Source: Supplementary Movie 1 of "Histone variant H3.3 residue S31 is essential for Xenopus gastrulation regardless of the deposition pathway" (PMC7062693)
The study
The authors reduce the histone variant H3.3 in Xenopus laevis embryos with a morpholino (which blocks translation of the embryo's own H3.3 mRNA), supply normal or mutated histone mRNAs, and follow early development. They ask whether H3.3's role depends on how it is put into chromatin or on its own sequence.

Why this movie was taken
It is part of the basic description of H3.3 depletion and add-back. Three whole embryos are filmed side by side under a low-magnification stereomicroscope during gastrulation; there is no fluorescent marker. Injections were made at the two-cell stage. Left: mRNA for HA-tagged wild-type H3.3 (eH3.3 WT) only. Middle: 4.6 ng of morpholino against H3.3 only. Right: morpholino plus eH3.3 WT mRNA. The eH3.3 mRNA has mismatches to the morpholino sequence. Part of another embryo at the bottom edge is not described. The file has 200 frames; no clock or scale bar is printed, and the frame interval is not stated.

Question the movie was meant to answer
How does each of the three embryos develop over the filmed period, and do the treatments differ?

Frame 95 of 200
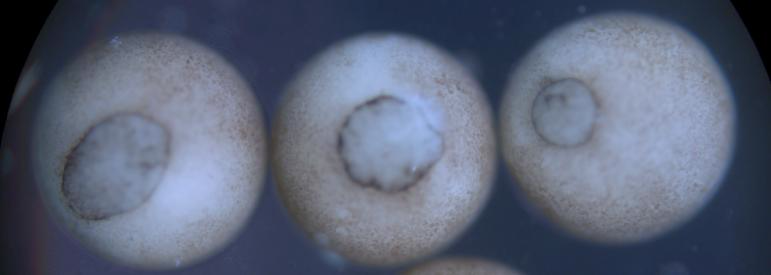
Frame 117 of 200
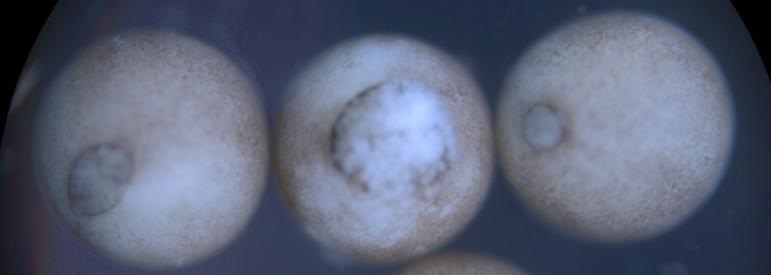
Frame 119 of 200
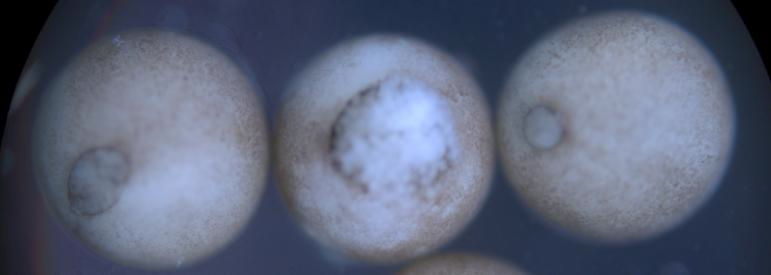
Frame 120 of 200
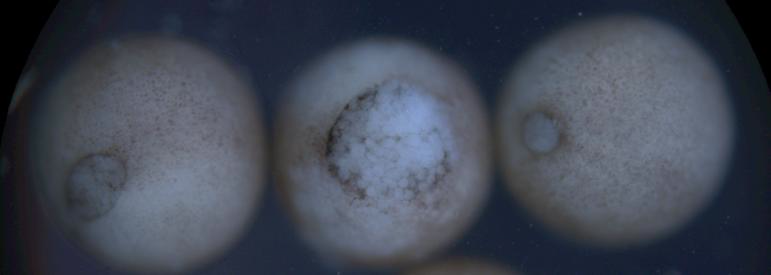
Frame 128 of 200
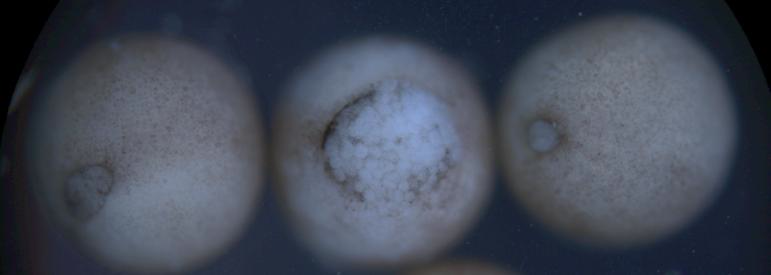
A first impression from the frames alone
The blastopore reopens and its ring fragments instead of merely stalling. Seen: a nearly continuous ring loses its line beside the pale body by about frame 91-95, gapes on a second stretch by frame 109-117, and the exposed yolk area widens, while both embryos given H3.3 mRNA keep closing. Inference: a ring under circumferential tension may recoil once weakened, or loosened yolk cells may push outward. Simple developmental delay does not predict reopening. One embryo per treatment limits the claim.

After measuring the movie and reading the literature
Dying frog embryo's half-closed blastopore widens again
In one filmed frog embryo lacking histone H3.3 (1 of 1 in this movie, not seen in either same-dose embryo of the other movie), the closing ring around the yolk stalls, breaks up and widens as the embryo whitens and its cells come loose, which looks like death rather than a ring springing back.

Counts first: the reopening is seen in the single depleted embryo of this movie (1 of 1), in neither embryo given H3.3 mRNA (0 of 2), and in neither embryo at the same dose in Supplementary Movie 2 (0 of 2). Tests of cause, a death or tension marker or a laser cut, cannot be run on these files.

During gastrulation a pigmented ring closes over the pale yolk cells. In the depleted embryo its area falls to about 7000 px2 by frame 80, stays there to frame 100, and rises to 9122 by 115 and 10551 by 119; a second tracker gives +29%. The surrounding skin turns round too, from inward to outward flow at frames 100-102. The method recovers a known expansion and ignores brightness and defocus, and both neighbours keep flowing inward. The large refocus jumps come later, at 120 and 129. Widening starts near 100, not 80; before that the ring mostly shifts sideways. Fading of the dark line on one side is ordinary: the embryo given only H3.3 mRNA does it and closes.

The mechanism is inferred. A ring that snaps should retreat fastest at the break, at once. Here the skin beside the first gap hardly moves until frame 108, the first outward motion is on the left and bottom, and it pauses, then grows. White tissue appears at the rim at 97 and at the lower rim and far lower-left skin at 101-102, with blobs shed from about 82. The embryo ends as loose rounded cells with a plume outside. I conclude it is falling apart, the first reader's 'loosened yolk' option rather than recoil. Against me: far-skin whitening coincides with the reversal instead of leading it, a small intensity jump at 101 may sharpen those onsets, and the left skin moves without whitening. Slow relaxation of a weakening ring, or a wound at the pale body as trigger, remain possible.

In Movie 2, blastopore area at 4.6 ng shrinks eight- to ninefold; one 9.2 ng embryo later peels beside its blastopore.

The paper reports arrest, prints a late still with the broken ring and writes 'Open blastopore, Embryo death'. Its Source Data list 106 of 115 and 90 of 101 morpholino-only embryos as dead, and the authors confirmed apoptosis to a reviewer. Nearest opened papers outside it describe embryo dissociation from the injection site (PMC2733083) and failed closure with lost adhesion (PMC526375). What is left as new is one measured reversal in one dying embryo, of low interest.

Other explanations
1. Elastic recoil after the ring breaks beside the pale body, as main cause (about 7%). For: circumblastoporal tension and elastic recoil are measured in explants (PMC5896886); the left skin moves without whitening. Against: motion should be fastest just after the break and next to it; instead flow near the pale body is about zero until 108, starts on other bearings, pauses at 108 and grows to 114. The test it needs, a laser cut or a filmed tension marker, cannot be run here, and the frame interval is unknown, so slow viscous relaxation is not excluded.
2. Local wound or exudate at the pale body, present at the rim from frame 1, as trigger (about 12%). For: first white burst is there, onset 97; several injected embryos in Movie 2 carry extruded blobs, the two uninjected none. Against: second gap and remote skin whitening elsewhere. Compatible with death as the end result.
3. Focus, light or angle (about 3%): large jumps only at 120 and 129; flow method insensitive to brightness and defocus.
4. Simple delay: does not predict outward flow in this embryo.
5. Normal bottle-cell internalisation: explains the early one-sided fading of the line (left embryo), not the widening.

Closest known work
PMC7062693 (source, opened): same embryo; arrest, open blastopore, death. Left as new: only the measured reversal of area and collar flow before the visible collapse, in 1 embryo. Szenker et al. 2012 Cell Rep (not opened, not found in the search; known through the peer review annex): H3.3 morphants with TUNEL-positive cells that come off. PMC2733083 (opened, passages): SAMDC-overexpressing embryos dissociate starting where the mRNA was injected, then lyse, with apoptosis; same collapse, earlier stage, other trigger. PMC526375 (opened, passages): XCEP2 morphants, delayed or failed blastopore closure, lethal at high dose, dissociating animal caps; other gene, no reversal described in the passages read. PMC5896886 and PMC9064293 (opened, passages): tension, recoil in explants, epithelium losing affinity for deep marginal zone; premise only. PMC10182286 (opening of abstract only): blastopore opening to release archenteron fluid; different process.

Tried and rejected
First kymograph centre lay below the blastopore and was redone. The sector tracker lost the rim near the pale body (negative contrast, frame 95), so a closed-path tracer was used. Movie 2 tracing of the lower 9.2 ng embryo jumped inward at frame 302 and is not used. Outline radius fails on bearings touching other embryos. A first per-bearing flow run crashed and was rerun with controls. My earlier wording that motion was 'steady' and that skin shedding clearly came first was too strong: flow pauses at 108, and only the visual blobs, not measured whitening, come earlier. 'Line loss means ring break' was rejected. Literature searches gave no direct match, titles and abstracts only.

